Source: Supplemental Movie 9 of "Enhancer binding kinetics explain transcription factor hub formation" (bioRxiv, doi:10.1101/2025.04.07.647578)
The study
The authors use lattice light-sheet microscopy of living embryos to follow local accumulations ("hubs") of Dorsal, and ask how they relate to enhancer DNA sequence and to active transcription sites.

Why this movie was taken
It compares three MS2 reporters driven by different snail enhancer pieces, imaged on the ventral surface in nuclear cycle 14. Left, sna: both enhancers, about 16 Dorsal binding sites. Middle, snaPE: proximal enhancer only, about 11. Right, snaDE: minimal distal enhancer only, about 3. Each panel is a 3D rendering of one example nucleus. Gray is endogenously tagged Dorsal-mNeonGreen. The coloured circle marks the reporter's transcription site, located with MCP-mCherry, which binds the MS2 RNA. Signal outside the nucleus was set to zero; contrast limits are the same in all panels. Volumes were taken about 9.56 s apart. Each panel has its own clock in minutes, from 0.00 to about 34. Scale bars 2 µm.

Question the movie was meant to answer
How does Dorsal signal in the nucleus and at the circled site behave over time, and does it differ between the three reporters?

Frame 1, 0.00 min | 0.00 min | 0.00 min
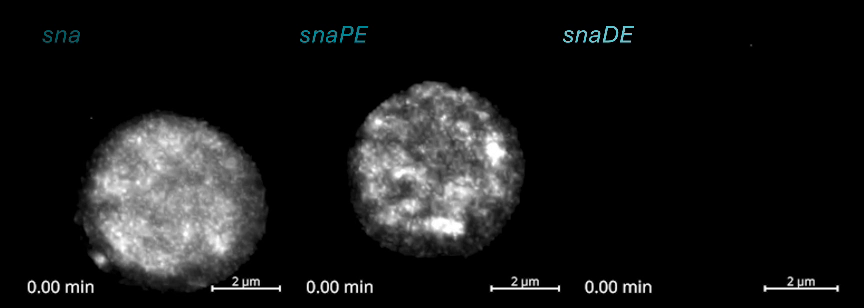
Dorsal is the NF-κB-family factor that patterns the fly embryo's dorsal-ventral axis. Toll signalling on the ventral side frees it from its inhibitor Cactus, so it enters ventral nuclei at high concentration and activates mesoderm genes such as *snail*, together with Twist and the pioneer factor Zelda. In other work, Dorsal leaves chromatin and nuclei at each mitosis and re-enters as interphase nuclei reform. Here each nucleus carries a *snail* reporter with about 16, 11 or 3 Dorsal sites, and the movie asks whether site number affects how Dorsal gathers where that reporter is transcribed.

The sna and snaPE nuclei already contain Dorsal at the start. It is unevenly spread in both, more finely grained in sna and gathered into distinct bright patches separated by dim regions in snaPE. One reporter locus is too small to reorganize a whole nucleus, so this contrast probably reflects nuclear age, embryo or imaging differences. No nucleus shows a circled site, so no reporter transcription has been marked yet, and none of the bright patches can be assigned to a reporter. The snaDE panel is empty; because signal outside the nucleus was zeroed, its nucleus has probably not yet been segmented, and this says nothing about Dorsal binding.

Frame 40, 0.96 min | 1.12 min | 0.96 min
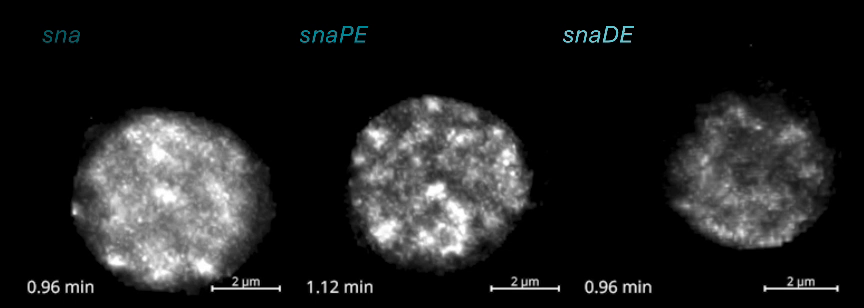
Dorsal keeps regrouping within these nuclei before any reporter transcription is marked. In snaPE, most bright patches cannot be matched from one volume to the next about 10 s later, although some enriched areas near the nuclear edge last for several volumes. The sna nucleus also forms distinct patches, clearly at 0.64 min and again by 0.96 min, with a smoother distribution between them, so its finer grain at the start was partly a momentary state.

In other work, most Dorsal-family binding events last only seconds, so molecules probably exchange rapidly among many clustered sites across the genome; chromatin motion and nuclear rotation could also shift the patches. With no circled site, none can be tied to a reporter.

The snaDE nucleus appears whole within one volume, too fast for import, which supports the segmentation explanation. Its Dorsal is dimmer, with a darker interior, perhaps because it is still refilling after mitosis; differences between embryos could also explain this.

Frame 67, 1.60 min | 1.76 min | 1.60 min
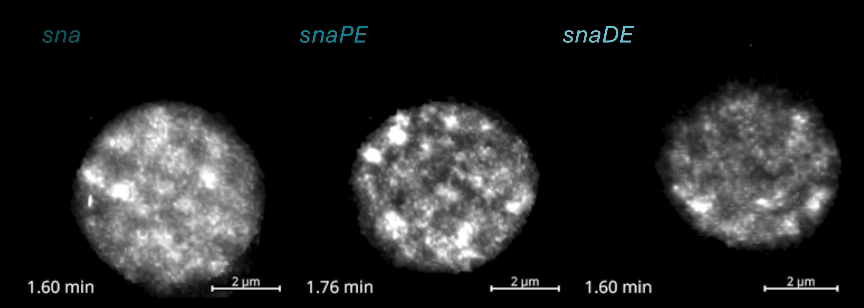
Dorsal now shows two timescales of clustering: most of the pattern still reshuffles between volumes, but a few larger accumulations last for tens of seconds. In snaPE, a strong group at one side of the nucleus recurs from 1.28 to 1.60 min, then weakens by 1.76 min as two compact patches brighten at the opposite edge. In sna, an enriched region near one edge recurs from 1.12 to 1.60 min while its shape changes. If single molecules bind for only seconds, as other work suggests, these longer-lived patches are probably maintained by repeated binding at clustered sites or by Dorsal-rich chromatin neighbourhoods, though nuclear rotation could also move them in the rendering.

The snaDE nucleus remains dimmer, but its dark interior has become more evenly filled and peripheral patches stand out by 1.60 min. That fits continued import and chromatin binding early in the cycle, without proving it. No transcription site is circled, so Dorsal clustering here cannot be linked to any reporter or its site number.

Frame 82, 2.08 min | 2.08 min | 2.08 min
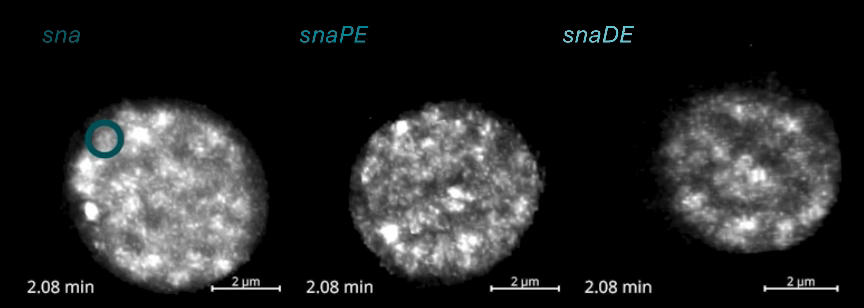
The sna reporter, with the most Dorsal sites, is the first to show marked transcription: its site is circled near the nuclear edge at 1.76 min and stays marked through 2.08 min. MCP-mCherry becomes detectable only after polymerases have transcribed the MS2 loops and enough RNA has accumulated, so initiation must have begun earlier, probably tens of seconds or more before.

Dorsal is enriched within the circle at 1.76 min, reduced to a small bright spot by 1.92 min, and close to the nuclear background by 2.08 min, while the site stays marked. A brief Dorsal visit could outlast itself through nascent RNA still being elongated, but in a 3D rendering Dorsal above or below the locus can also contribute. The brightest, more persistent patch lies elsewhere along the same edge, so strong clustering does not by itself identify the reporter.

The snaPE and snaDE nuclei keep reshuffling Dorsal without a marked site. One nucleus each cannot tie this order to site number.

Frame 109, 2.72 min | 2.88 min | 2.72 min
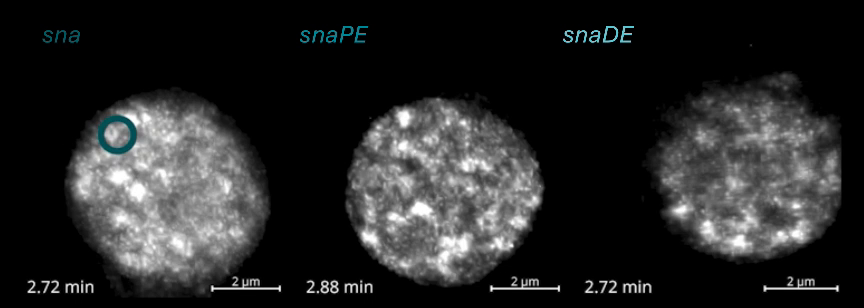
The sna reporter keeps transcribing without a strong, stable Dorsal accumulation at its locus. Its site has now been marked for about a minute, yet Dorsal inside the circle stays near the nuclear background at 2.24 min and is only modestly higher by 2.56 to 2.72 min. A brighter cluster sits just beside the site at 2.24 min, but its depth is unknown. Polymerases already on the gene could keep the MS2 signal going between brief Dorsal visits, or a few bound molecules may be enough, too few to stand out here.

Elsewhere in sna, the compact peripheral patch that had been brightest shrinks by 2.24 min and is gone by 2.56 min, so even long-lived clusters disperse or move. In snaPE, one patch near the edge holds its place from 2.08 to 2.88 min while its neighbours change, which argues against whole-nucleus rotation as the only cause of reshuffling. In snaDE, a peripheral band at 2.24 min breaks into separate patches. Neither of these nuclei has a marked site.

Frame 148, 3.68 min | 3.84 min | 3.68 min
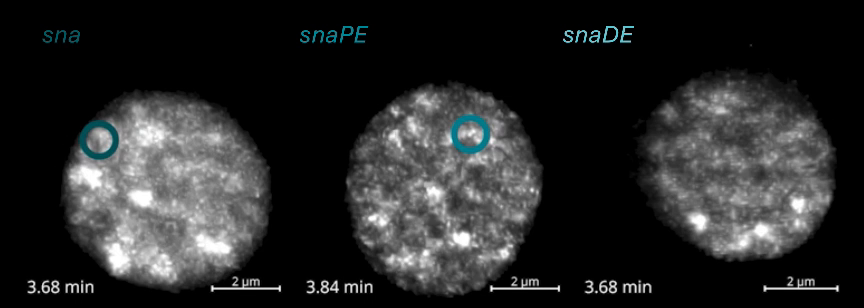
Dorsal now builds a clear hub at the transcribing sna reporter and then loses it. Its site is among the most Dorsal-rich spots in the nucleus in all four volumes from 2.88 to 3.36 min, reaching about 1.7 times the nuclear mean; it shrinks to a small remnant by 3.52 min and is near background at 3.68 min, while the site stays marked. A hub lasting about half a minute probably reflects many short binding events at clustered sites, and nascent RNA could keep the MCP signal going after it disperses.

The snaPE reporter becomes marked at 3.04 min, with a small Dorsal spot at one side of the circle. A much brighter patch lies just outside it from 3.20 to 3.52 min, then is gone by 3.68 min; it could be a hub near the locus or an unrelated cluster at another depth. Dorsal inside the circle rises to about 1.5 times the nuclear mean at 3.84 min, in that volume only so far.

The snaDE nucleus now holds about a third more Dorsal on average than when it first appeared and is wider, which fits continued import early in the cycle. It gathers Dorsal into a few compact peripheral patches but still has no marked site, so strong clusters form without visible output from this reporter.

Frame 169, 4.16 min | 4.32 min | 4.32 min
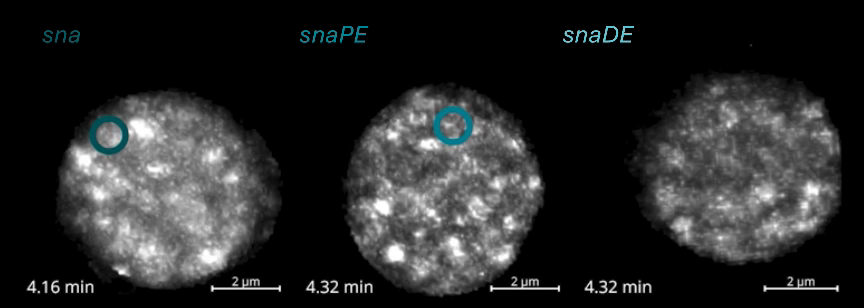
Dorsal returns to the transcribing sna reporter in a second burst, about as strong as the first but shorter. Signal at its site rises from near background at 3.68 min to one of the brightest spots in the nucleus at 3.84 min, is weaker but still raised at 4.00 min and is close to the usual nuclear level by 4.16 min. Rebuilding at the same locus within one volume suggests that its clustered sites, and perhaps open chromatin or cofactors, repeatedly recapture Dorsal. The site stays marked throughout, so the MCP signal outlasts each hub.

The loss may not be purely local, because other sna clusters also fade at 4.00 min. By 4.16 min a compact patch sits just beside the site; the hub may have shifted off the locus, or this may be a separate cluster at another depth.

The snaPE reporter stays marked with only weak Dorsal at its site after 3.84 min, even as compact clusters sharpen elsewhere by 4.32 min. In snaDE, the compact peripheral patches break down into a more diffuse pattern by 4.16 min, still without a marked site.

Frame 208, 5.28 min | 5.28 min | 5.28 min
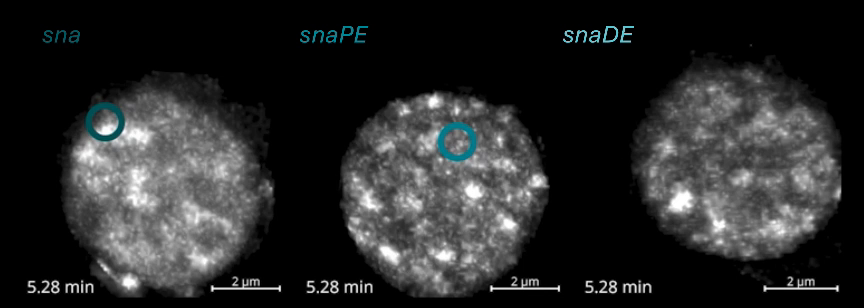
Dorsal now holds a sustained hub at the transcribing sna reporter, the longest so far. Its site goes from the usual nuclear level at 4.16 min to bright by 4.32 min, stays among the brightest spots in all six volumes through 5.12 min, and at 5.28 min keeps only a smaller spot toward one side of the circle. From 4.80 to 4.96 min Dorsal elsewhere in this nucleus becomes smoother, with few other strong clusters, so a nucleus-wide rise cannot explain the hub. Repeated binding at the reporter's clustered sites, perhaps helped by cofactors or active chromatin, is a likely cause. An adjacent cluster along the nuclear edge could still contribute in projection.

The snaPE reporter remains marked, but Dorsal at its site is only modestly raised, toward the circle's edge at 4.48 to 4.64 min, while stronger clusters form elsewhere. Visible hubs therefore need not accompany ongoing transcription.

In snaDE, a peripheral region repeatedly regains Dorsal, dimming at 5.12 min and becoming very bright at 5.28 min. With no marked site, it cannot be assigned to the reporter.

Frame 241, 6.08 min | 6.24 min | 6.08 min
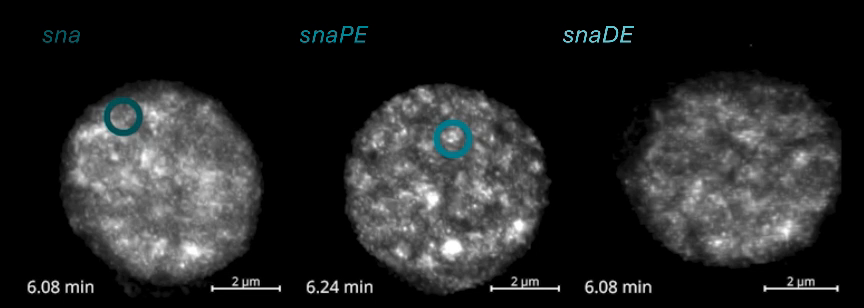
The sna reporter loses its sustained hub in steps while transcription stays marked. From 5.28 to 5.60 min Dorsal at the site is reduced to a smaller bright spot, at 5.76 min it is weaker, at 5.92 min it returns for a single volume, and by 6.08 min it is close to nuclear background. The hub therefore decays with flickers rather than in one clean drop, as expected if molecules keep rebinding while their local number falls. Near the dip, a cluster along the neighbouring nuclear edge brightens at 5.76 min, then disperses by 6.08 min. Dorsal may have moved to nearby chromatin, but independent binding there would look the same. RNA from polymerases already loaded could keep the MCP signal going.

The snaPE site stays weak until 6.24 min, when a modest Dorsal spot appears inside the circle; one volume cannot distinguish recruitment from ordinary reshuffling. A far stronger cluster away from the site recurs through most of this interval, so some other region probably retains Dorsal better than this reporter.

In snaDE, the very bright peripheral patch shrinks from 5.44 min and is lost by 5.92 min, leaving a more even pattern. The reporter remains unmarked.

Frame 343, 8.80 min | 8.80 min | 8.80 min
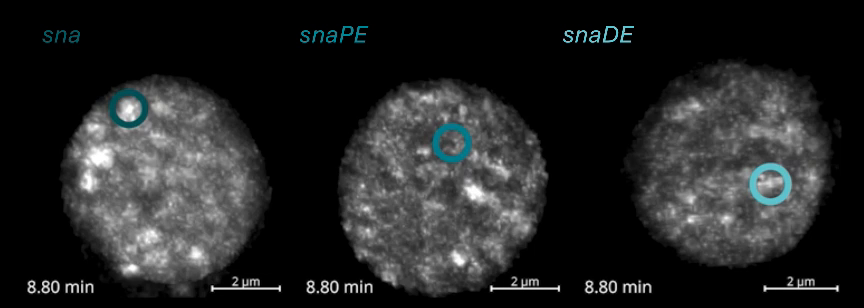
The snaDE reporter, with the fewest Dorsal sites, is now transcribing: its site is first circled at 8.80 min, several minutes after the other two on their own clocks. Dorsal at the newly marked site forms an elongated patch about 1.8 times the nuclear mean, among the most Dorsal-rich spots in the nucleus in this volume, although stronger clusters appeared earlier. The compact cluster that recurs from 6.56 to 8.48 min lies across the nucleus, so it was probably not at this reporter. Fewer sites could delay activation by making productive Dorsal binding rarer, but another snaDE nucleus in this study is marked by 2.40 min on its clock, so a late start is not fixed by this enhancer; nuclear age and chance may matter as much.

The sna reporter regains Dorsal repeatedly: its site is bright at 7.04 and 7.36 min, below the nuclear mean at 7.84 min and among the brightest spots at 8.80 min. This strengthens the case for repeated recapture at the active locus.

The snaPE site also holds brief Dorsal spots, clearest at 6.40 min and 7.04 to 7.20 min and weaker at 8.00 min, but it is dim again at 8.80 min while still marked. Similar flicker occurs throughout that nucleus, so specific recruitment remains uncertain.

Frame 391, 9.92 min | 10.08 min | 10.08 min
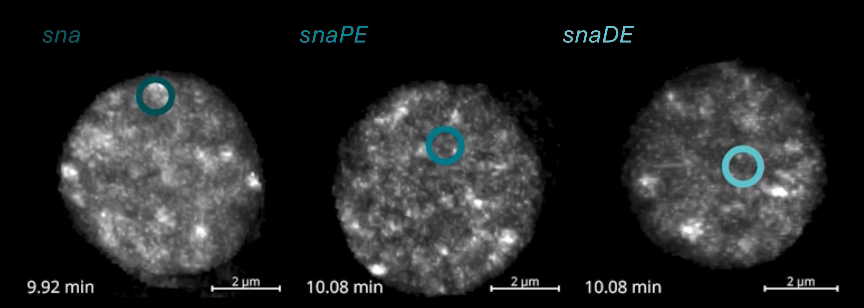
The newly active snaDE reporter keeps its transcription mark while losing its Dorsal enrichment. The elongated patch at 8.80 min is gone by 8.96 min; a weaker rise returns at 9.28 min, and Dorsal at the site then stays near or below the nuclear average from 9.44 to 10.08 min. With about 3 sites, this enhancer may hold too few molecules to show as a hub, or hold them too briefly; RNA from polymerases already loaded, and inputs such as Twist, could sustain the signal. This nucleus still builds strong clusters, including one just beside the site at 9.76 min and others farther away at 10.08 min, so Dorsal is not lacking.

The sna site fluctuates but rarely empties: Dorsal there is high at 9.12 to 9.44 min, peaking at 9.28 min, falls to the nuclear average at 9.76 min and is raised again at 9.92 min. The snaPE site gains only a modest spot around 9.28 to 9.76 min. Over this minute the sna site thus holds the most Dorsal and the snaDE site the least, in one nucleus each.

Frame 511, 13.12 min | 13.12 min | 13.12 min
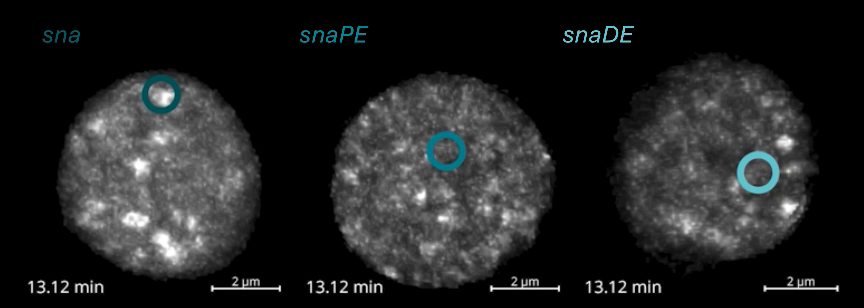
The sna reporter captures its strongest Dorsal hub so far, loses it gradually and then captures another, while all three reporters stay marked as transcribing. Dorsal at its site jumps to almost twice the nuclear mean at 10.24 min, is still among the brightest spots at 10.72 min and stays raised through 11.20 min. It is then modest and variable, near background at 12.32 and 12.64 min, and bright again at 12.96 to 13.12 min. A hub that lasts about a minute while single NF-κB molecules stay bound for seconds [PMC6353211] needs repeated rebinding. From 11.36 min a second strong cluster near the opposite edge appears in most volumes, at a nearly constant place, including at 12.64 min when the reporter is weak. The two loci therefore fluctuate independently.

The snaPE reporter has a bright cluster against one side of its site at 11.04 min and a smaller one just outside another side at 11.68 min, but the site is dim by 12.64 min. These could be brief hubs offset from the RNA signal or unrelated neighbours.

The snaDE site stays mostly near or below the nuclear average, with one modest rise at 12.48 min, despite strong clusters between it and the nearby nuclear edge at 13.12 min. Its transcription still needs no visible hub, consistent with sparse or brief Dorsal binding.

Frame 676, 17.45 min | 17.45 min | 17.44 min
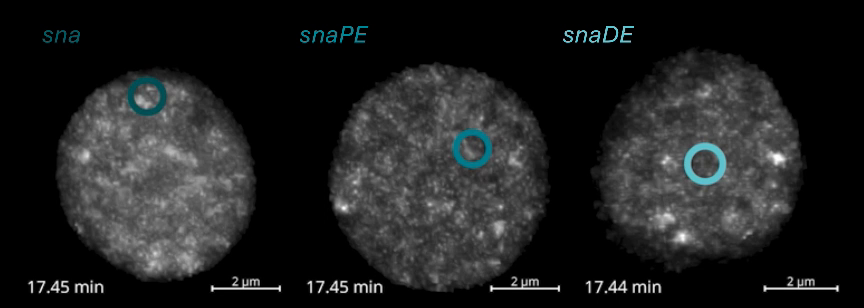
The sna reporter keeps capturing Dorsal in short bursts even as clusters elsewhere in its nucleus weaken. Its site reaches about 1.8 times the nuclear mean at 13.61 and 14.89 min, with smaller bursts at 14.25, 15.21, 16.01 and 17.29 min, and falls to or below the mean between them, at 13.93 and 15.85 min. Each burst lasts one to three volumes, so hubs here form and disperse within about 10 to 30 s. At 16.01 min the rest of the nucleus is fairly smooth, so the site's enrichment again looks local. The cluster near the opposite edge is also regained in most volumes, so this nucleus has at least one other site that recaptures Dorsal as well as the reporter does.

The snaPE site shows mostly faint flecks like those throughout its nucleus, is below the mean from 15.85 to 16.49 min in nearly every volume, and brightens briefly at 17.13 to 17.29 min. The snaDE site stays near or below the nuclear average, although a bright cluster touches its outer rim at 14.40 min. After 16.00 min this locus shifts toward the nuclear centre in projection, probably through nuclear rotation or chromatin motion, and its Dorsal stays low. All three sites remain marked, so transcription continues across these different Dorsal levels.

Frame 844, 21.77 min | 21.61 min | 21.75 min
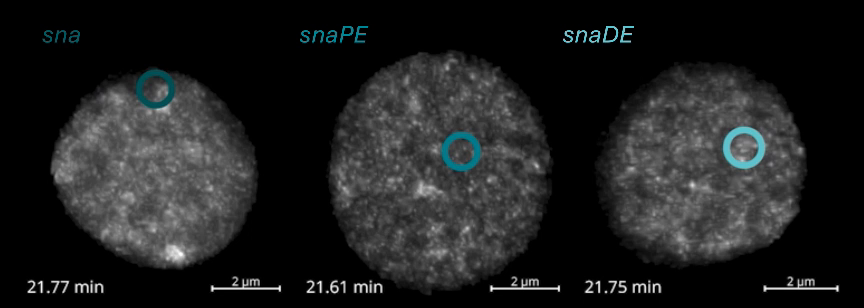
The sna reporter still draws Dorsal in repeatedly, alternating with a persistent cluster elsewhere in its nucleus. Dorsal at the site is near or below the mean at 18.09 to 18.25 min, high from 18.89 to 19.37 min, high again from 20.01 to 20.49 min and at 21.29 to 21.45 min, then drops below the nuclear mean at 21.77 min. At 20.97 and 21.13 min a cluster lies at the circle's rim while the centre is weak, which may be an offset hub or a neighbour in projection. Meanwhile the cluster near the opposite edge is among the nucleus's strongest in most volumes, weakening only briefly, as at 18.09, 19.37 and 21.45 min. It returns to nearly the same place, so it is probably one Dorsal-rich locus, possibly endogenous *snail*, but nothing here identifies it.

The snaPE site has brief rises at 18.41 and 19.85 min among faint flecks. The snaDE site rises in several volumes: about 1.5 times the nuclear mean at 20.00 min and again at 21.75 min, when the nucleus's strong clusters have dispersed. Even about 3 sites may therefore capture Dorsal briefly, though neighbouring chromatin could contribute. All three sites remain marked.

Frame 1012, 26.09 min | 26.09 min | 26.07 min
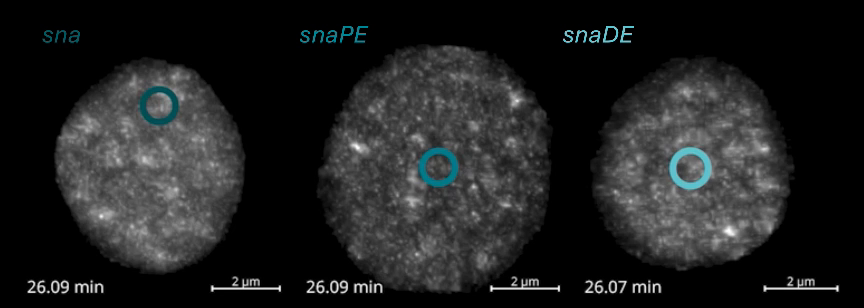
The sna reporter recaptures Dorsal in another strong burst after its longest quiet spell since early in the movie. Its site is at or below the nuclear mean from 21.77 to 22.57 min, flickers up at 22.73 min, reaches about 1.8 times the mean at 23.21 min and stays raised through 24.01 min, then returns at 24.97 and 25.45 min. So this locus can still gather and hold a hub for most of a minute after more than 20 min of marked transcription. The cluster near the opposite edge stays strong to about 22.73 min and then becomes weaker and intermittent, with compact returns such as 25.77 min; it is not evident at 26.09 min. Loss at one locus while the other gains argues against a single nucleus-wide cause.

The snaDE site gains Dorsal to about 1.8 times the nuclear mean at 23.19 min, its clearest enrichment since it was first marked, and stays modestly raised to about 24.79 min before falling at 25.27 min. This supports brief capture by a few sites, although the locus now lies nearer the nuclear centre, where overlapping chromatin could add signal.

The snaPE site shows mainly flecks, while stronger clusters come and go elsewhere. All three sites remain marked.

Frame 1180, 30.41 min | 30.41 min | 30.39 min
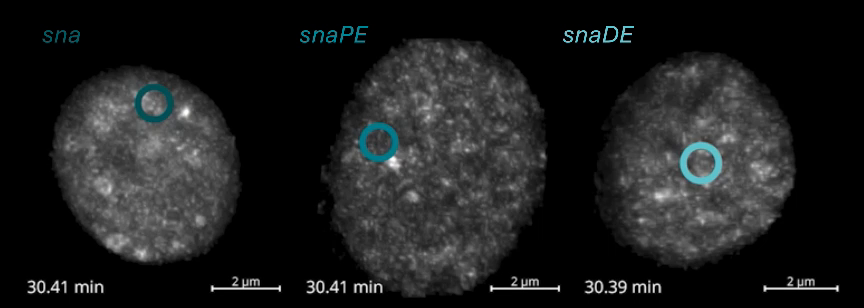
The snaPE reporter now shows its clearest Dorsal hubs so far, while Dorsal at the sna site weakens. The snaPE site reaches about 1.4 to 1.6 times the nuclear mean at 26.25 to 26.41 and 26.73 to 26.89 min, and again at 29.45, 29.77, 30.09 and 30.25 min, with dim volumes between. At 29.93 and 30.41 min a bright cluster lies about 0.7 µm from the site instead, so one hub may be shifting around the locus, or a neighbour may overlap it in depth. The locus meanwhile drifts from the nuclear centre toward the edge. About 11 sites may therefore support brief, repeated hubs.

The sna site holds a bright spot toward its rim at 26.25 to 26.41 min, then stays mostly modest. From 28.17 to 30.41 min a compact cluster sits about 0.7 to 1.1 µm away on the same side in nearly every volume, missing only around 28.97 to 29.13 min. This could be a hub offset from the nascent RNA or a neighbouring Dorsal-rich locus; its constant direction argues against random reshuffling.

The snaDE site fluctuates around a modest level without a sustained hub. All three sites remain marked, so transcription continues between visible hubs.

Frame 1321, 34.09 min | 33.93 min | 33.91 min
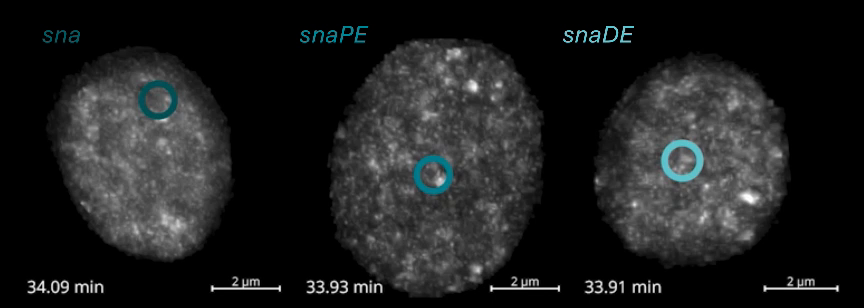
The snaPE reporter ends the movie with bright Dorsal inside its circle, but probably by meeting an existing cluster rather than by building a hub in place. From 31.05 to 32.65 min a strong cluster keeps nearly the same place in the nucleus, about 2.3 to 1.5 µm from the site. The site then moves from near the edge to the nuclear centre, almost 2 µm in about 2.5 min, and the gap closes to 1.1 µm at 32.97 min, 0.8 µm at 33.45 min and less than 0.2 µm at 33.77 min, when Dorsal in the circle reaches twice the nuclear mean. A separate spot inside the circle at 33.29 min suggests that some Dorsal also binds locally. Chromatin motion could bring the two loci together, but nuclear rotation could also align loci at different depths.

The sna site stays mostly weak apart from a brief rise at 31.37 min, with clusters recurring beside it, as at 32.33 and 32.65 min. The snaDE site holds a bright spot for a single volume at 30.71 min and rises more modestly at 33.91 min, so it too captures Dorsal only momentarily.

All three sites remain marked. Over the movie, Dorsal hubs recurred most clearly at sna, but intermittently, while transcription stayed marked between them; one nucleus each cannot establish dependence on site number.

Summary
Toll signalling sends Dorsal into ventral nuclei, where it activates mesoderm genes such as *snail*. In all three nuclei Dorsal was clustered rather than uniform. Most of the pattern changed between volumes about 10 s apart, while some clusters lasted or returned to the same place for minutes, probably through repeated brief binding at clustered sites.

The reporters were first marked as transcribing at 1.76 min (sna), 3.04 min (snaPE) and 8.80 min (snaDE), and each stayed marked in every later volume. The sna site repeatedly gained and lost Dorsal hubs: 2.88–3.36, 3.84, 4.32–5.12, 9.12–9.44, 10.24–11.20 (the strongest, almost twice the nuclear mean), 13.61, 14.89 and 23.21–24.01 min, among others. After about 26 min it was mostly weak, with a cluster beside it. The snaPE site showed mainly flecks until brief hubs at 26.25–26.89 and 29.45–30.25 min, then an apparent encounter with an existing cluster by 33.77 min. The snaDE site had only isolated rises, clearest at 8.80, 23.19 and 30.71 min. Nascent RNA from polymerases already loaded could bridge the gaps between hubs.

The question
Partly answered. Nuclear Dorsal is clustered and constantly rearranging, and hubs at active sites are transient. Until 26 min the sna site was in the top tenth of positions in its nucleus in about 40% of volumes, against about 15% for snaPE and 5–10% for snaDE; after 26 min the figures were 12%, 37% and 10%. Such runs lasted up to six volumes at sna but never more than one at snaDE. Compared with positions at the same distance from the nuclear centre, the sna site was clearly enriched, except against one other cluster, until about 26 min. The snaPE site (until its late hubs) and the snaDE site were not clearly distinct from such positions. Sites can be marked with little Dorsal enrichment, as in sna at 6.08 min and snaDE at 17.44 min. The contrast between sna and snaDE fits more sites capturing more Dorsal, and capturing it for longer, but single nuclei vary widely: in a companion movie a ventral non-target *hb* site reached the top tenth in about 27% of volumes, against 41% for sna there. The order of first marking is also not firm, since another snaDE nucleus is marked by 2.40 min. Unequal Dorsal levels and projection overlap prevent a firm conclusion, and the circle does not show how much RNA is being made.

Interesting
1. A second cluster in the sna nucleus, near the edge opposite the reporter, returned to nearly the same place in most volumes from about 11.4 to 22.7 min and intermittently later. It may mark endogenous *snail* or another Dorsal-rich target. The persistence is clear; the identity is unknown. Tagging candidate loci in living embryos would test this.

2. A cluster recurs about 0.7–1.1 µm from the sna site late on, on the same side, in nearly every volume from 28.17 to 30.41 min and often afterwards. The hub may be offset from the nascent RNA, or a neighbouring locus may bind Dorsal. The recurrence is clear, but depth is hidden. Measuring 3D distances with the reporter DNA labelled, against random nuclear positions, would separate these.

3. Mean Dorsal signal falls in all three nuclei, by about 40–45% in sna and snaPE from early to late and by about a quarter in snaDE after an initial rise of about a third to 3–4 min, and coarse patchiness falls too. The initial snaDE rise fits import. Dilution could contribute later, most clearly in snaPE, which lengthens from about 4.8 to 7.0 µm, but sna dims with little change in outline and growth in depth is hidden. In snaDE the level is nearly flat from 10 to 27 min, so steady photobleaching alone is unlikely to explain everything. Imaging embryos first exposed late in the cycle would test bleaching; measuring nuclear volume, total Dorsal and a histone marker together would test dilution and chromatin changes.

